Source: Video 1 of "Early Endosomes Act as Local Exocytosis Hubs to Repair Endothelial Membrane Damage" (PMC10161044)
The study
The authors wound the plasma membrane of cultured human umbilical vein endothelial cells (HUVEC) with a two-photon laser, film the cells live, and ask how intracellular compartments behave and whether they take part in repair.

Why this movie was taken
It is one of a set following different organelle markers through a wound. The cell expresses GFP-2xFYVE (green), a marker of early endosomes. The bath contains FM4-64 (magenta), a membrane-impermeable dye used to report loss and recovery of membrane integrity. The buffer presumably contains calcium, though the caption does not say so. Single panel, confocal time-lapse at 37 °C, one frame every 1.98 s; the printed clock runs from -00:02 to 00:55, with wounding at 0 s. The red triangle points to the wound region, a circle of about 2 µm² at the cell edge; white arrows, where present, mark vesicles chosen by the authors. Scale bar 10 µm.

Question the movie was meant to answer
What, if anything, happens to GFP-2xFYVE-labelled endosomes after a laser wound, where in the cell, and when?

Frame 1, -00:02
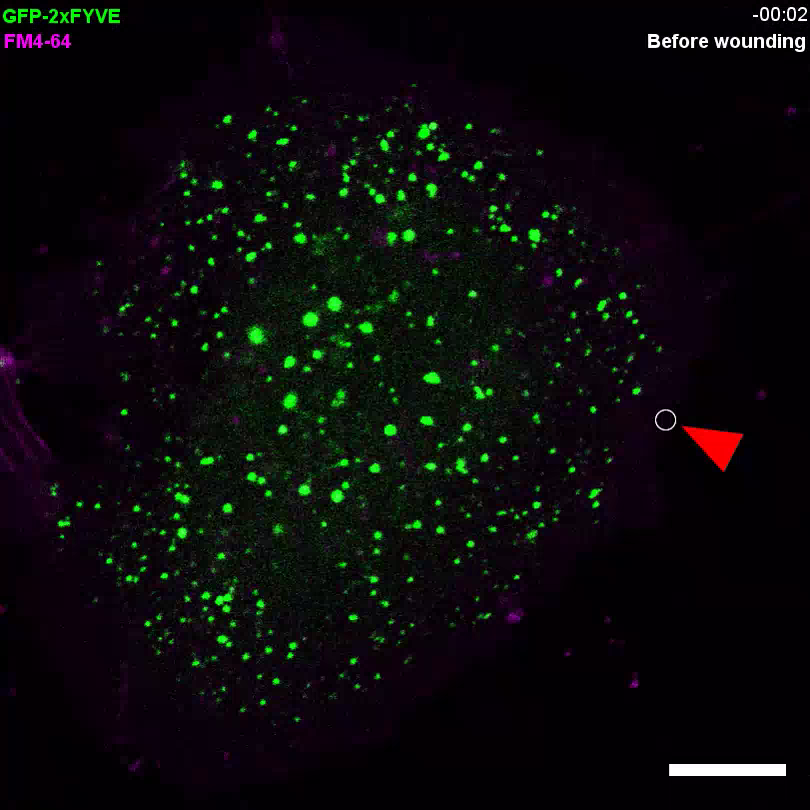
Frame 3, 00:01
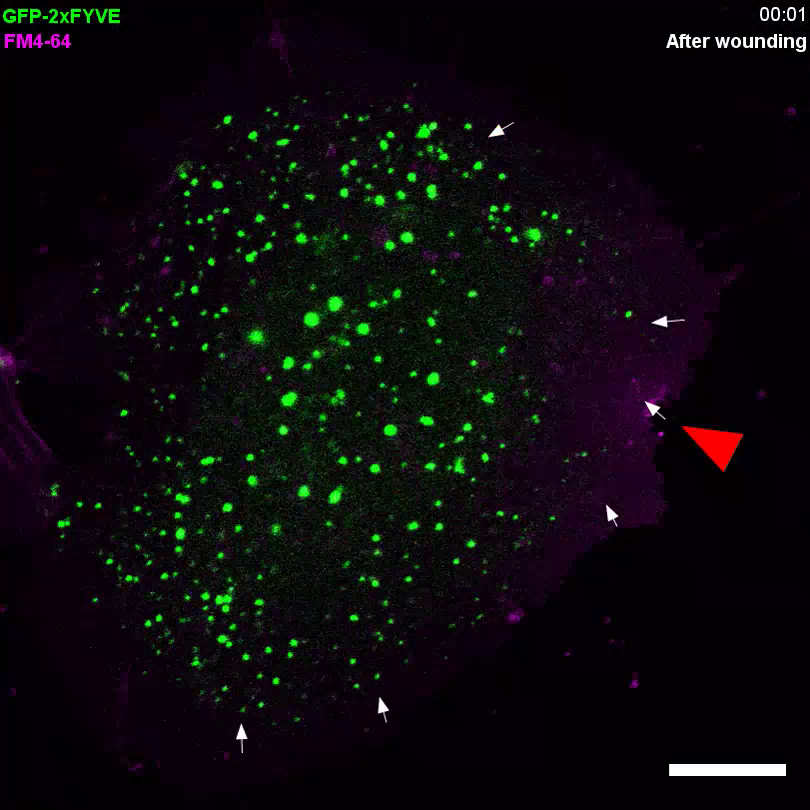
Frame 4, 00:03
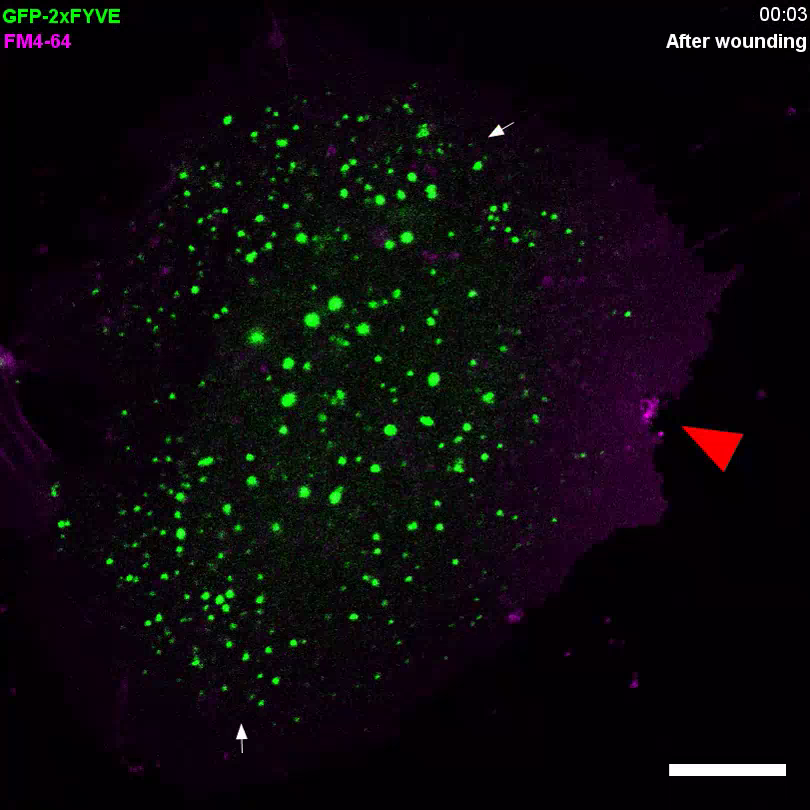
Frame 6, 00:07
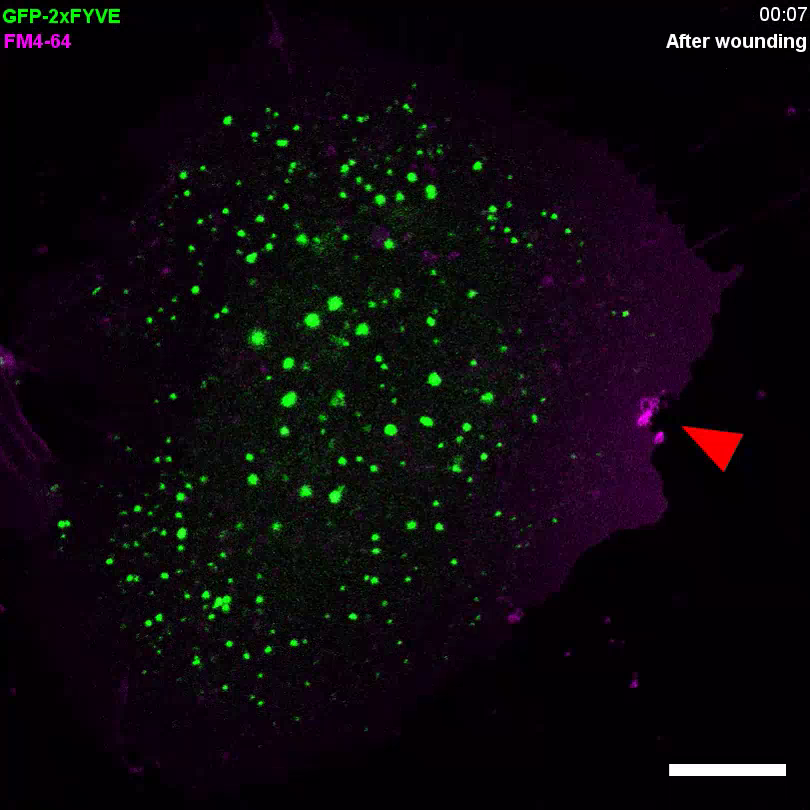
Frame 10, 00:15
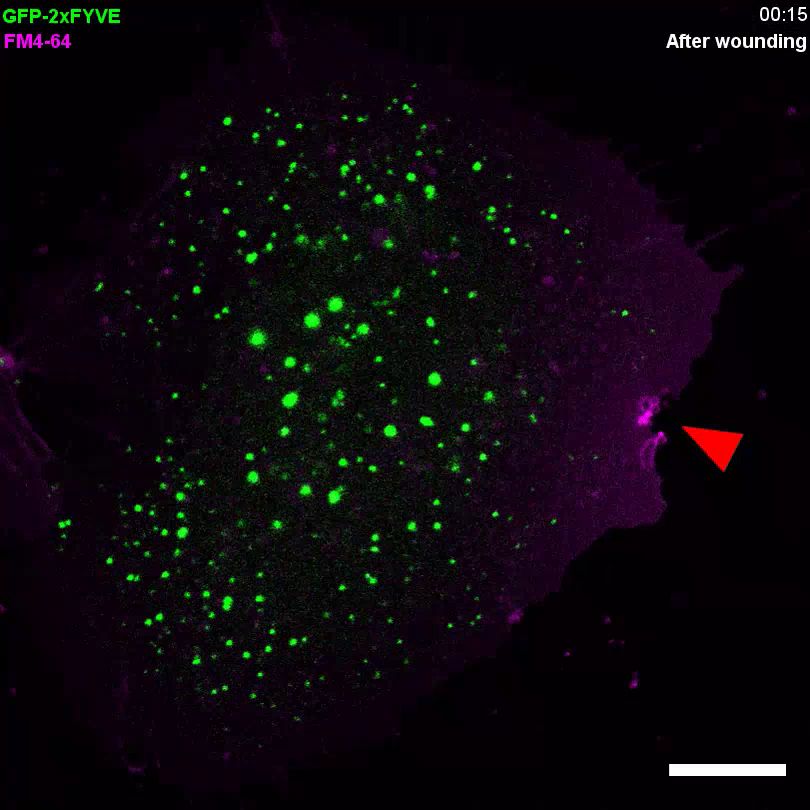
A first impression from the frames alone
Endosome loss sweeps around the cell rim within seconds, reaching margins ~50 µm away while central endosomes closer to the wound survive. Seen: between 00:00 and 00:01 the wound-side lamella loses most GFP-2xFYVE puncta. By 00:03 individual puncta along distant margins also go. Large central endosomes at 20–30 µm largely stay. Nothing accumulates at the hole. The response therefore seems to follow cell geography or organelle class (thin periphery, small endosomes, nearness to the surface) as well as distance. Known: buffered calcium diffusing alone would cover less ground in ~3 s. Inference: a fast relayed signal (store calcium release, voltage change or membrane tension) may act on a primed peripheral pool that fuses with the plasma membrane. If so, wounding triggers exocytosis across the cell and not only delivery of a local patch.

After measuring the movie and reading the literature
Wound-triggered endosome loss also reaches far margins
After a small laser wound at one edge of a human endothelial cell, early endosomes near the wound vanish within two seconds and, in two of two cells filmed with this marker, a smaller share more than 35 µm away vanish a few seconds later; in one of those two cells the far ones are seen opening to the outside, which sits poorly with the paper's wording that the release is strictly local.

What is not tested comes first: this movie has no calcium, pH or cargo reporter and no z-stack, so it shows endosomes vanishing, not why.

When the cell is wounded at its right edge, early endosomes do not vanish only beside the hole. In the first frame after wounding 22 of 29 within 15 µm are gone, while those beyond 35 µm are almost untouched (7 of 119). One frame later 23 of 122 far endosomes go, against about 4.5 per frame later on, and the far count stays down. Over five steps 55 of 164 far endosomes are lost, against 19 of 121 in a late control. Nothing drifts, surviving far spots keep their brightness, and the loss is spread over the image. The delayed far loss is real in this cell.

The rest of the observation is weaker. Central endosomes at 20–30 µm survive best, but far central ones survive at only 0.61–0.65, and edge distance and size are trends at most out there. Among far endosomes of this cell timing does not follow distance (rho 0.08), so 'a sweep around the rim' is not shown.

A companion movie, S4, gives the mechanism for another cell. With the surface reporter TfR-pHuji, far endosomes turn from green to red in place at about 3 s; 80% of lost far ones gain red signal against 10–23% of kept ones. There 47 of 121 endosomes beyond 35 µm are lost, timing does rise with distance (rho 0.69, n=60), and an unwounded neighbour is steady. Rim nearness matters in every band, but far endosomes that fuse are the larger ones, against the proposed rule. Transferrin and LAMP1 movies give weak and slight versions.

The likeliest driver is the calcium front the paper images crossing one cell between 1.5 and 3 s. That link is inferred. Entry through an open hole and relay by stores are both open; histamine's failure to trigger loss says that high calcium or something more is needed, and S5's focus jump hides its first seconds.

The paper calls the response strictly localised. Its Fig 1H nevertheless plots edge loss, Fig 3B plots later rises in circles 4–5, and the authors' arrows mark far vesicles in both movies. Against a general far response, Fig 1G circle 5, Fig 3B circle 6 and Fig S19 show little on average, and its EM and nanobody captions report nothing far away. A 2024 paper by the group mentions peripheral deposition. What is left is a measured delay in two cells and a wording that is too strong for them; prevalence is unknown.

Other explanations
1. Relayed signal (store release, voltage, membrane tension), the first reader's choice. No test here. Graded timing in S4 argues against a near-instant voltage or tension signal; store relay is open. From S4, r²/4t is roughly 130–270 µm²/s (my calculation), near remembered values for free calcium, so buffered diffusion looks too slow but entry saturating the buffers is not excluded. About 35% that a relay contributes.
2. Focus shift or cell thinning. Against: no drift, survivors unchanged, steady neighbour in S4. A real focus jump in S5 removed 58% of spots in one frame and most came back. Not fully excluded in S1 without a z-stack. About 8% as main cause.
3. Marker detaching (PI3P loss) without fusion. Not excluded by S1; diffuse green does not rise beyond 25 µm, weak evidence. In S4 about 20% of lost far endosomes show no pHuji gain, so some may belong here. About 12%.
4. Turnover and detection dropout. Explains about 0.16 of the 0.34 far loss in S1, not the one-step peak. About 5% for the peak.
5. Rim nearness or size as the selecting rule. Rim nearness holds in all S4 bands (p≤0.001) and near the wound in S1 (p=0.002), but is not significant farther out in S1. Size points the opposite way in far S4: lost spots are larger (median 50 against 23 px, p=3e-5).

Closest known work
Nearest: PMC10161044 (source, opened). Same effect, calcium-dependent, fusion shown by TfR-pHuji; it states the response is local, though Fig 1H and Fig 3B plot edge loss and delayed circles 4–5.
PMC11672324 (same group, 2024, opened in passages): TfR deposition 'at and around the wound site as well as in peripheral parts of the cell close to the PM'; fusion near and further away in cells on stiff gels, especially unrepaired ones. No front timing in the passages read.
PMC10667805 (2023, opened in passages): Rab5, Rab11 and VAMP3 endosomes in C2C12 cells fuse after focal injury, and ionomycin alone triggers it. No distance or delay in the passages read.
Left as new: only the per-endosome distance–time measurement (2 cells) and the explicit tension with 'strictly localized'. Three searches found no such map for early endosomes.

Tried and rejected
- Logistic model on wound distance, edge distance, intensity and size: beyond 25 µm no coefficient for distance or edge stood out; intensity and size are collinear with opposite signs. Not used.
- Scan line, drift and focus: rejected as main causes.
- Far-only timing in S1: null (rho 0.08).
- In S4 within 15 µm only 45% of lost spots gain red signal; the paper calls fusion at the wound very transient.
- S3 transferrin: step loss 0.76 at <12 µm; at 30–40 µm 0.09 then 0.20; at 40–50 µm 0.06 then 0.12–0.13; 50–65 µm no clear change over its 0.03–0.13 background. Weak.
- S2 LAMP1: 0.48 near; 0.04 then 0.08 at 30–40; 0.02 then 0.04 at 40–50. Slight.
- S5 histamine: 58% drop at addition, then recovery; a focus artefact.
- The S4 late-control script crashed after printing its tables.
- Spot number depends on masking and tracking (269 to 375).
- Movie S10 (VAMP2) and tomogram movies S6–S9 not opened. Movies are author-selected.

